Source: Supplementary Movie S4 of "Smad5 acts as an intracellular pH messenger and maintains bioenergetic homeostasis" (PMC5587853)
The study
The authors express GFP-tagged Smad5, a protein best known as a downstream component of BMP signalling, in cultured human cells. They change the cells' surroundings (temperature, extracellular pH, osmolarity) and examine where in the cell the protein is found.

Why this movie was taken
It is one of a set of live recordings, each with a different change of conditions; this one is the acidic extracellular pH case. HEK293 cells expressing GFP-Smad5 were cultured at 37 °C and then placed in acidic extracellular conditions for recording. In the related experiments in the text, acidification was done with 10 mM hydrochloric acid for 10 min at 37 °C; the caption does not say whether the same dose was used here. Green is GFP-Smad5; there is no separate marker for the nucleus or cell outline. Single panel, many cells in the field. The printed clock runs from 00:00 to 11:24, most likely minutes:seconds. No scale bar is given.

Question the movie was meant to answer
Does the distribution of GFP-Smad5 within the cells change under acidic extracellular conditions, and if so, how and how quickly?

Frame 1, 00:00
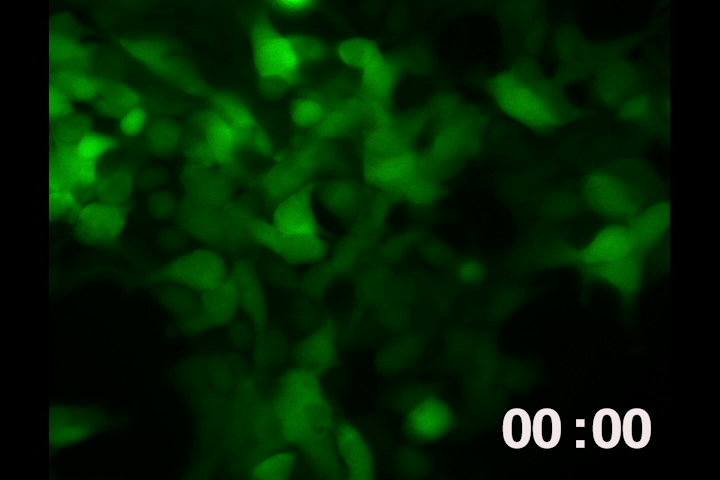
These HEK293 cells carry GFP-Smad5, a signalling protein that shuttles between cytoplasm and nucleus through the nuclear pores. In the classical pathway, BMP receptors phosphorylate Smad5 at its C-terminal tail; it then partners with Smad4 and accumulates in the nucleus to regulate genes, while dephosphorylation favours its return to the cytoplasm. Its location therefore reflects a balance of import, export and retention. The experiment asks whether extracellular acid shifts that balance. Cells normally buffer their cytosol and expel protons through membrane transporters, but a strong external acid load usually lowers intracellular pH as well, so Smad5 could respond to it directly or through altered transport or signalling.

At the start, GFP-Smad5 fills most cell bodies fairly evenly, and extends into the tapering processes of the spread cells near the cell-free gap. Few cells show a distinct nucleus, either brighter or darker than its surroundings, so the protein probably occupies both compartments, although blur from overlapping, rounded cells could hide modest differences. Brightness varies widely from cell to cell, most likely through unequal expression and cell thickness. Because GFP itself can dim in acid, the contrast between nucleus and cytoplasm within each cell will be more informative than total brightness.

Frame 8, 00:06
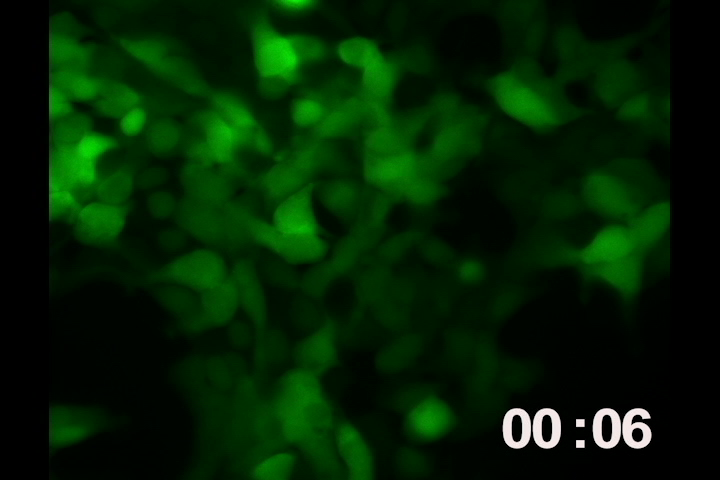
GFP-Smad5 has not visibly redistributed by the next image of the series: cell bodies and tapering processes keep the same fairly even signal, and no nucleus has become brighter or darker than its surrounding cytoplasm. The cells also hold their shapes and contacts, so there is no sign yet of swelling, shrinkage or retraction.

GFP-Smad5 is too large to diffuse freely through nuclear pores and probably depends on transport receptors, so its nuclear share should change only as many molecules are imported or exported. The acid may also need time to mix and to lower the pH inside the cell. Overall brightness is steady too, giving no hint of the dimming that strong cytosolic acidification would cause in GFP. Neither the moment of acid addition nor the real time between images is marked, so this interval serves best as a baseline.

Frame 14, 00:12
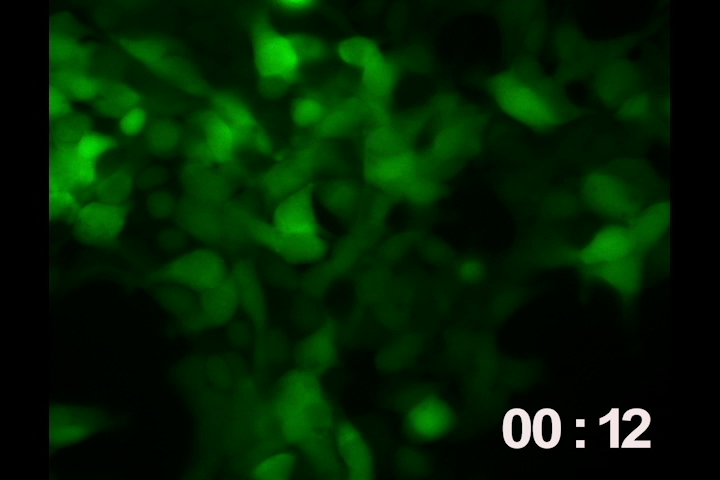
GFP-Smad5 still shows no visible redistribution in the third image. The cell bodies and the processes bordering the gap keep the same diffuse signal, and no nucleus has newly emerged as brighter or darker than the cytoplasm around it. Import and export may be continuing underneath, since balanced exchange through the pores would leave this picture unchanged.

The steady brightness also limits how far the cytosol can have acidified. If the tag is EGFP, which loses about half its fluorescence near pH 6, a steep fall in internal pH should have dimmed the cells together, and no such dimming is apparent. Either the acid has not yet reached the cells in full, or their buffers and proton-exporting transporters are holding the cytosol for now; a small pH drop would escape notice here. Any Smad5 response to acid is therefore not complete at the first moment recorded.

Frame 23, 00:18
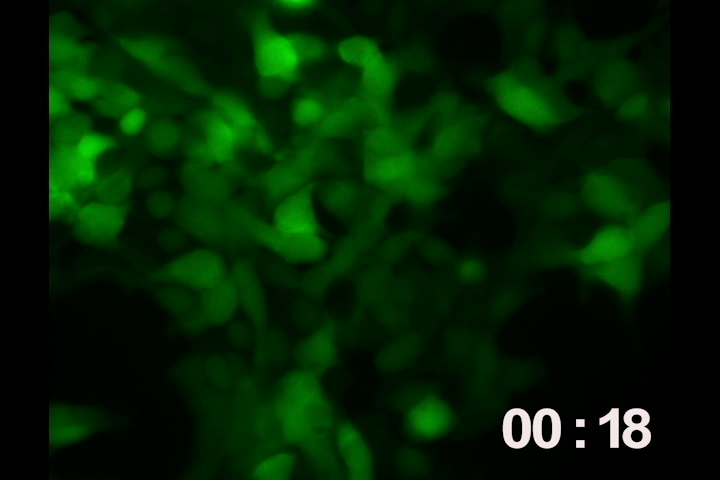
GFP-Smad5 keeps essentially the same distribution in the fourth image. Its signal still runs evenly through most cell bodies and into the processes beside the gap, and no population of nuclei has separated from its cytoplasm. Most cells hold their contacts; the slight changes lie mainly along the edges of a few bright cells, as small adjustments of cell outline would produce, and not across whole nuclei. Brightness is unchanged, so there is no reading of a fall in cytosolic pH.

The unchanged pattern argues against an abrupt relocation at the start of the recording, but not against a gradual one. If acid acts by altering Smad5 itself or its import and export, the protein must still pass through the nuclear pores before a difference builds up.

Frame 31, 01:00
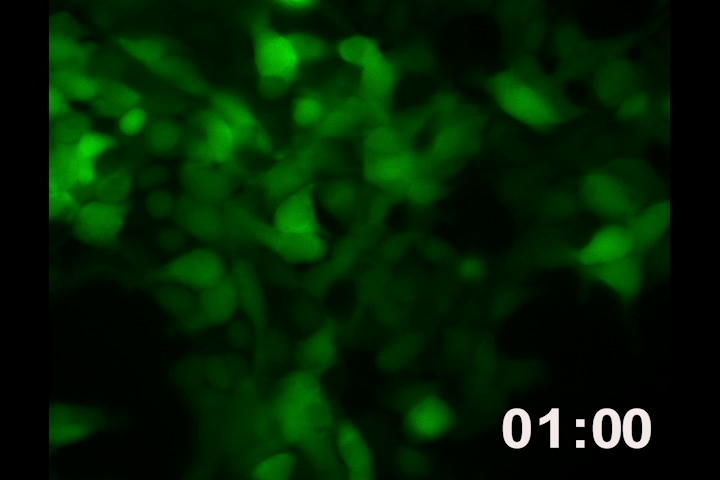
GFP-Smad5 may be just starting to shift: the contrast between nucleus-sized cell centres and their surroundings rises by about 2% since 00:18, with more cells gaining than losing. The eye cannot yet pick out new bright nuclei, since signal remains diffuse through most cell bodies and into the processes bordering the gap. Overall brightness is unchanged, so there is still no sign of a steep cytosolic pH drop, though a modest one could go unseen.

Such a faint change could be the first small imbalance between import and export, or only slight changes in cell outline and focus, and later images are needed to decide. The clock has passed from 00:24 directly to 01:00, so it is not counting minutes and seconds; only a few images have passed since the start, and their real spacing is unknown. The absence of a large change therefore cannot be turned into a limit on how fast Smad5 moves.

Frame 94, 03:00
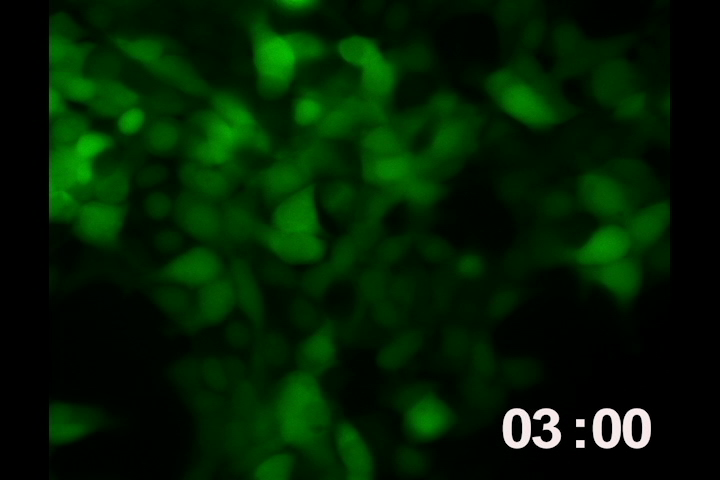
GFP-Smad5 is now clearly shifting toward the nucleus, and in most of the cells that can be read. Nucleus-sized rounded centres stand out across the crowded sheet, in dim and moderately bright cells as well as in the bright spindle-shaped cell: the surrounding cytoplasm loses about an eighth of its signal since 01:00 while the centres lose only about half as much. The dimmest cells show the largest relative gain. The change builds gradually and is still partial.

Uniform quenching or bleaching would lower nucleus and cytoplasm together, so it does not explain the growing contrast. Some cells also change shape: the bright wedge-shaped cell in the middle spreads into the dark space beside it, and a thin process below the bright pair at the gap fades, so part of the local change is cell rearrangement. Acidification could be tipping Smad5 transport toward import, weakening its export, or increasing nuclear retention. In related work, lower cytosolic pH slowed Smad5 export and raised its nuclear share, and blocking BMP receptors did not alter its pH-dependent distribution [PMC12494554]; this movie does not itself separate these routes.

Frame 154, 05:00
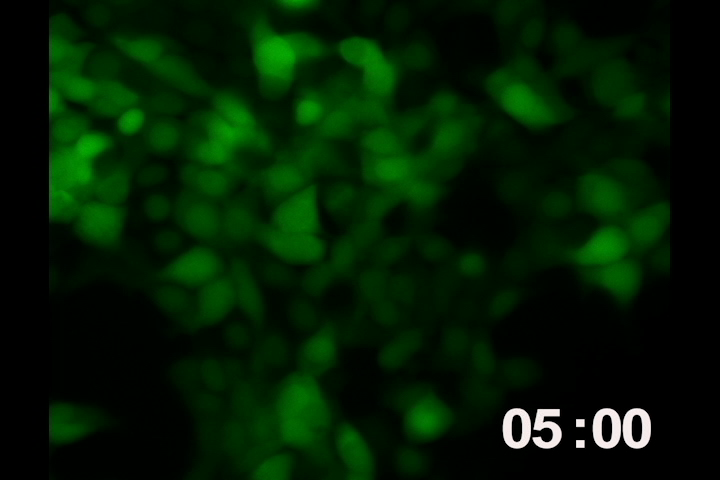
GFP-Smad5 keeps moving toward a nuclear distribution at about the same pace as before, with no sudden phase between clock 03:00 and 05:00. Nucleus-to-surroundings contrast rises by about another 7%, and nearly every readable cell takes part, including crowded dim cells in which separate ovals now replace an even sheet of signal. The cytoplasm loses about a tenth of its signal and the nuclei about half that share, so a substantial cytoplasmic pool remains.

Persistence across many successive images makes a brief fluctuation unlikely. A sustained bias in import, export or nuclear retention could produce this drift as molecules keep exchanging through the pores. In related work the pH response depends on clusters of acidic and basic residues in the MH1 domain [PMC12494554], so protonation changing Smad5's own charge is a plausible cause, though not one this movie tests. The whole field also dims by nearly a tenth, from bleaching, mild acid quenching or illumination. Several thin processes beside the gaps fade or shorten; cytoplasmic loss of Smad5 would do this, but real retraction may contribute. Cells keep their positions and show no lysis.

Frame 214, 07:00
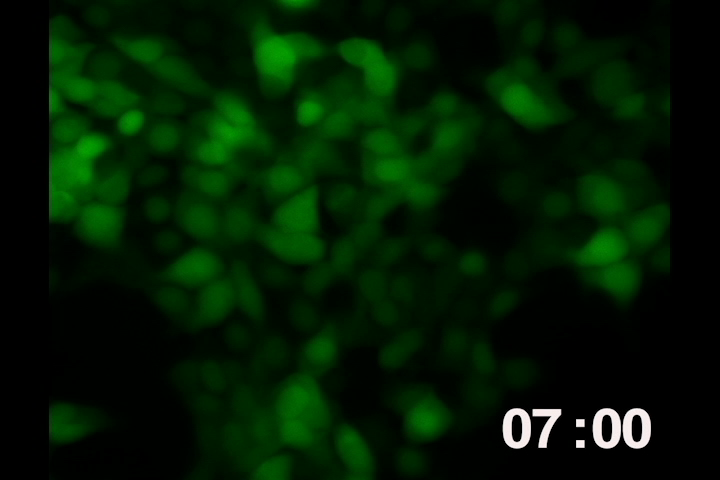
GFP-Smad5 continues its shift toward nuclei with little slowing: contrast between nuclei and their surroundings rises by about 6% between clock 05:00 and 07:00, and most readable cells gain. In the large spindle-shaped cell the signal is now concentrated in a compact oval that stands out from both tapered ends, and in the crowded sheet individual nuclei are easier to tell apart. The bright cell with a long tail at the gap edge changes least, keeping cytoplasmic signal in its tail.

Continued exchange through the pores, with import or nuclear retention favoured over export, fits this steady drift. The field as a whole has dimmed by about a fifth since the start. Bleaching, illumination change or mild cytosolic acidification quenching GFP could each do that, and none alone would keep raising the nuclear share. Cells hold their positions, so gross shrinkage or lysis is not driving it.

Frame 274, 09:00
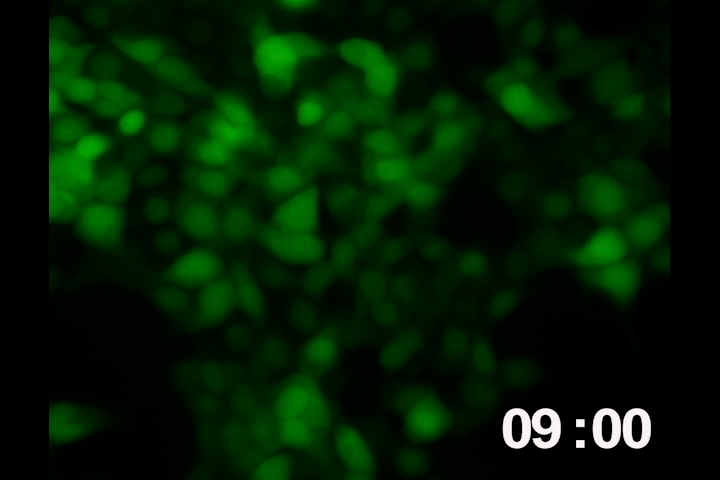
GFP-Smad5 goes on accumulating in nuclei relative to cytoplasm, by about 5% more contrast between clock 07:00 and 09:00, and most readable cells still gain. Dim cells show it best, now appearing as compact ovals against faint surroundings; the nucleus of the spindle-shaped cell is more sharply outlined. The bright pair at the gap edge changes less and still carries signal in its tapered ends, so a substantial cytoplasmic pool remains there.

Import plus retention therefore still exceeds export, and no new balance has been reached. The earlier general dimming has stopped and partly reversed: nuclei brighten by almost a tenth while the cytoplasm hardly changes. Illumination or camera gain could lift the whole field, and recovery of cytosolic pH could relieve GFP quenching; the movie cannot tell these apart. A recovering total does argue against bleaching as the sole cause of the dimming. Without a nuclear marker some ovals could be small rounded cells, but most appear inside cell bodies that were previously even.

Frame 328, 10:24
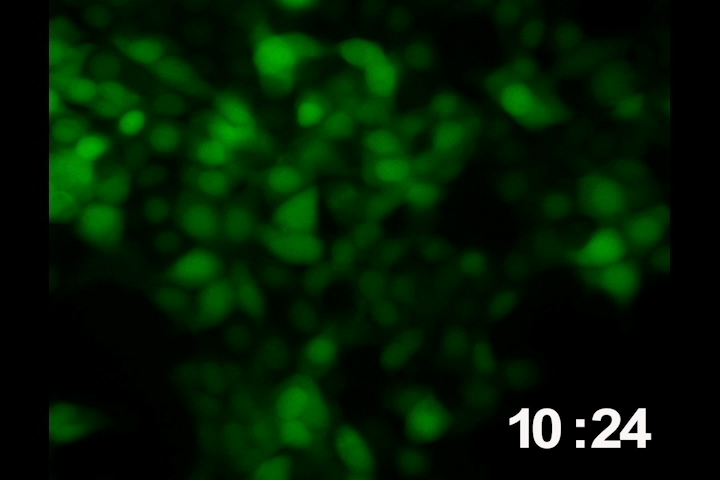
GFP-Smad5 is still shifting toward nuclei and has not settled. Contrast between nuclei and surroundings rises by a further 4 to 5% between clock 09:00 and 10:24, a pace close to that of the preceding interval, and about four in five readable cells gain while almost none lose. Ovals in the crowded sheet grow more distinct, and the spindle-shaped cell concentrates more of its signal in the nucleus, although the bright pair keeps cytoplasmic signal in its tapered ends.

Continuing gain means that import together with nuclear retention still outweighs export in most cells. Weakened export is one candidate, because ongoing import would then fill the nucleus slowly from the cytoplasmic pool; stronger import or nuclear binding could look the same here. Overall brightness peaks around 10:00 and falls back by 10:24. Nuclear contrast keeps rising through both phases, so this brightness swing does not drive the shift. Cells show no lysis.

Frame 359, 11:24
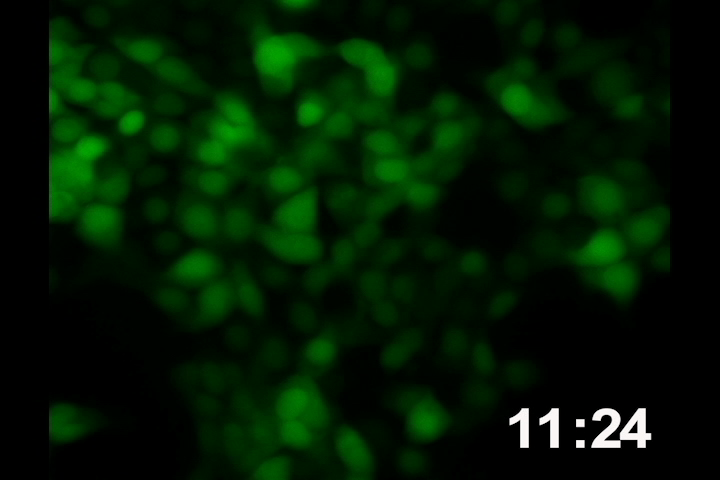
GFP-Smad5 is still becoming more nuclear when the recording ends. Contrast rises by another 2 to 3% since clock 10:24, in roughly two thirds of readable cells, with almost none reversing. The spindle-shaped cell now has one compact bright nucleus and fainter ends, and the crowded cells show separate ovals, while the bright pair at the gap retains signal in its tapered ends. The cells have neither restored the starting balance nor clearly reached a new one.

Over the whole movie, Smad5 shifts gradually toward nuclei in most readable cells, faint at 01:00, clear by 03:00, and continuing at a fairly steady pace to the last image. Dim cells change most; some bright cells change little. If acid is the cause, its effect on import, export or nuclear retention persists throughout. Cells remain in place without lysis, though several thin processes fade or shorten and a few cells change outline, so shape contributes in places. This movie alone cannot show whether receptor-driven phosphorylation is involved.

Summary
Smad5 shuttles through nuclear pores, so its location reflects a balance of import, export and retention. At 00:00–00:18, GFP-Smad5 filled most cell bodies and tapering processes evenly. A faint shift began by 01:00 and was clear by 03:00, when nucleus-sized centres stood out while the cytoplasm dimmed. It then continued at a fairly steady pace, without a visible plateau or reversal, to 11:24. Most readable cells took part, including crowded dim ones that ended as compact ovals with faint surroundings.

For nuclei outlined in the middle or late images, contrast with the immediate surroundings rose by roughly 30–40% overall. This is an index affected by blur and neighbouring cells, not a true nuclear fraction. Overall brightness fell by about a fifth by 07:00, partly recovered near 10:00, then fell again, while nuclear contrast rose throughout. Cells stayed in place without lysis, though several thin processes faded and some outlines changed. The movie holds 60 different images shown five per clock unit, and the clock jumps from 24 to the next whole unit, so it counts playback time. Real speed is unknown.

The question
Yes: GFP-Smad5 shifts gradually from a diffuse pattern toward nuclei. The movie answers "whether" and "how", but not "how quickly" in real time, nor whether the shift was complete. Uniform quenching, bleaching or gain change cannot raise the nuclear share; improving focus, cell shape and the missing nuclear marker leave its size uncertain. This movie has no neutral-pH control and does not mark acid addition. The study's companion recording at basic pH runs the other way, with nuclei becoming darker than cytoplasm, so a nuclear gain is not what imaging these cells always produces. Other work on the same reporter finds it nuclear at external pH 6.0 and cytoplasmic above 7.6, with no effect of BMP-receptor inhibition, and links low cytosolic pH to slower export [PMC12494554]. Acid is therefore the likely cause, probably through pH sensing by Smad5 itself, though this movie does not prove that.

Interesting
First, dim cells shift more than bright ones: contrast rises by about half in the dimmest third and by somewhat over a quarter in the brightest. High expression might saturate import or nuclear binding sites, though thickness and blur could mislead. Confidence is low to moderate; plotting nuclear-to-cytoplasmic ratio against expression, with a nuclear marker and confocal imaging, would test it.

Second, the shift has no plateau within the movie. Slowed export with continuing import would empty the cytoplasm gradually, as seen. Confidence is moderate for the continued rise and low for its cause. A longer recording would show the end point; photobleaching one compartment would measure exchange, restoring neutral pH would test reversibility, and blocking CRM1 would show what export loss alone does.

Third, brightness dips and partly recovers while the shift continues. GFP quenching followed by recovery of cytosolic pH is one possibility, a change of lamp or camera gain another. If pH did recover, Smad5 did not return with it. Confidence is low; a ratiometric pH sensor in the same cells would decide. A membrane marker would likewise show whether the thin processes that fade, and the central bright cell that spreads into its neighbouring dark space, reflect cytoplasmic depletion, retraction or volume change.

